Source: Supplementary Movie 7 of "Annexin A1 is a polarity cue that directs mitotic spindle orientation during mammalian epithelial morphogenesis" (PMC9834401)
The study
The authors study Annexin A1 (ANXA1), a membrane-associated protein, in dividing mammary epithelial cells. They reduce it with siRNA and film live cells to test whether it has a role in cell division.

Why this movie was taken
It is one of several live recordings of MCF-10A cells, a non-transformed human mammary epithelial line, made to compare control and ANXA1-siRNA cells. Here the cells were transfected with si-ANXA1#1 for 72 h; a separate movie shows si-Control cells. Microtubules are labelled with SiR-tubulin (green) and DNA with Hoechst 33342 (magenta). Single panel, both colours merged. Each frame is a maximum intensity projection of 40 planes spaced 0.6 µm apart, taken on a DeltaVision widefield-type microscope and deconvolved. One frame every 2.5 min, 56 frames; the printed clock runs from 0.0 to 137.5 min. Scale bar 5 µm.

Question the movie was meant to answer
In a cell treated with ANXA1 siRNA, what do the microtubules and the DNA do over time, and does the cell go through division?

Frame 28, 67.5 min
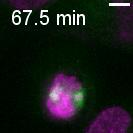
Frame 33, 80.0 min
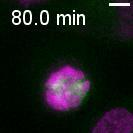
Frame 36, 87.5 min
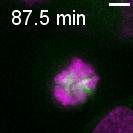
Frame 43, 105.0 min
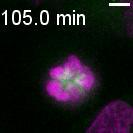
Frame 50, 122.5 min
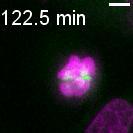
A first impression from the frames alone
Spindle turning largely stops once the poles lie inside the chromosome array. Frames: before about 70 min the spindle turns or rocks by tens of degrees. After the array opens, its landmarks keep nearly the same orientation: the lobe on the side away from the lower neighbour and the cleft opening beside one pole remain recognisable from about 77.5 to 122.5 min, apart from modest shape change. The notes call the late array a ring or tilted spindle but do not note that turning has nearly stopped. Inference: the poles, now close together and surrounded by chromosomes, may have lost astral contact with the cortex and so lost torque. The stable clefts along the pole axis also mean the array is not a simple ring seen end-on. Gradual microtubule loss or a spindle standing on end, whose rotation is poorly seen in projection, are alternatives.

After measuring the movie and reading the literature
Spindle settles long before its poles are enclosed
In this one cell lacking Annexin A1 the spindle swings by about 110 degrees in the first half hour and then only rocks, so its steadiness after 70 minutes began about 40 minutes before chromosomes surrounded its poles.

Two tests the proposed mechanism needs, three-dimensional orientation and astral microtubules in this cell, cannot be run on a projected movie. The third, whether turning stops when the poles become enclosed, was run and came out against it. Everything here is one cell.

The first reader saw a spindle that turned until about 70 min and then held still. The steadiness is seen; the timing is wrong. The pole axis sweeps 111 degrees between 10 and 32.5 min, while the spindle assembles. From 32.5 to 70 min it rocks with a standard deviation of 9.7 degrees, and from 72.5 to 125 min with 9.3 degrees. A one-break fit puts the change at 30 min, about 40 min before enclosure, and other settings agree. Mean step size changes by -0.4 degrees at enclosure (95% interval -3.8 to 2.9) for the poles and -2.0 (-4.6 to 0.6) for the DNA. Steps over 10 degrees number 5 of 15 before and 8 of 21 after for the poles, 3 of 15 and 2 of 21 for the DNA.

Some results lean the reader's way. Summed DNA turning falls from -40 to +2 degrees, and landmarks in sampled frames from about 87.5 min keep their orientation within 10-15 degrees of the reference. Pole angles become noisier as the poles come together, so a small quietening could be hidden. But DNA steps had already shrunk by frames 21-29 (4.75 degrees, against 4.67 later; a post hoc split).

What changes at 65-75 min is the view: pole separation falls from 24 to 18 and then 15 pixels, and the plate rounds and widens. Tilt out of the plane, shortening and chromosome spreading would all do this. I infer a mixture; the cause is untested. The spindle was already short early on, about 24 pixels against 44 in the control at a similar scale.

No other tubulin movie, 0 of 3, encloses its poles. The other bipolar knock-down cell also swings early and then moves less, while the control does not sweep; two cells do not make a rule.

The paper shows this cell (Fig. 4a) and plots spindle angles in both planes. It reports longer, buckled astral microtubules at unchanged intensity, which does not favour astral loss. Early orientation followed by steadier angles is known in fly tissue; in long arrest with scattered chromosomes, spindles start rotating. I find no stop tied to enclosure. Pole positions in the z-stacks would settle the tilt.

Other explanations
1) Enclosed poles lose astral contact and torque. For: slightly smaller DNA steps and less summed DNA drift late (p=0.10 for steps). Against: turning stopped about 40 min earlier; pole steps and pole events do not fall (5/15 v 8/21); DNA quietening is already complete in frames 21-29 (post hoc). Astral microtubules are not resolved; in the paper knock-down cells keep them, longer and buckled with unchanged intensity. About 5%.
2) Spindle on end, so rotation is poorly seen. Fully on end is unlikely, since two spots stay visible; partial tilt likely. It weakens my own comparison: with close poles the axis is noisier (pole v DNA step correlation 0.85 before, 0.57 after), so real pole quietening could be hidden. The DNA measure is less affected and shows only a non-significant fall.
3) True shortening with chromosome spreading as the main cause of the opening: about 35%. In published scattering, rotation starts rather than stops.
4) Light or dye damage, dying cell: not excluded; DNA compacts and saturates in frames 52-56.
5) Drift: neighbours shift by several pixels, but translation cannot give 111 deg.

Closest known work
Nearest opened: PMC9834401, same cells and same movie; reports excess xy and z oscillation and small spindles. Left over: only the time course within this one cell, an early sweep then rocking, which the unlabelled traces may already contain.
PMC4958339 (opened): fly wing disc; centrosome angles to the tissue plane start near random, are oriented about 6.9 min later, then do not differ significantly. Same early-orientation pattern; differs in organism, axis, no arrest.
PMC3149067 (opened): prolonged metaphase gives chromosome scattering followed by spindle rotation; opposite sign.
PMC5832872 (opened): prometaphase rosette and equatorial ring; similar ring-like look, but early and transient.
Abstracts only, not opened: PMC2686716, PMC5603589, PMC12179144.

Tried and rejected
Second-moment green axis in Movies 5 and 6 was unstable with lens-shaped spindles; replaced by the two-spot fit, where Movie 6 frames 7-8 are less secure because the spindle is nearly end-on and small. DNA principal axis not used after frame 30, as the array is nearly round. Registration to frame 32 ambiguous. Duplication and saturation checked.

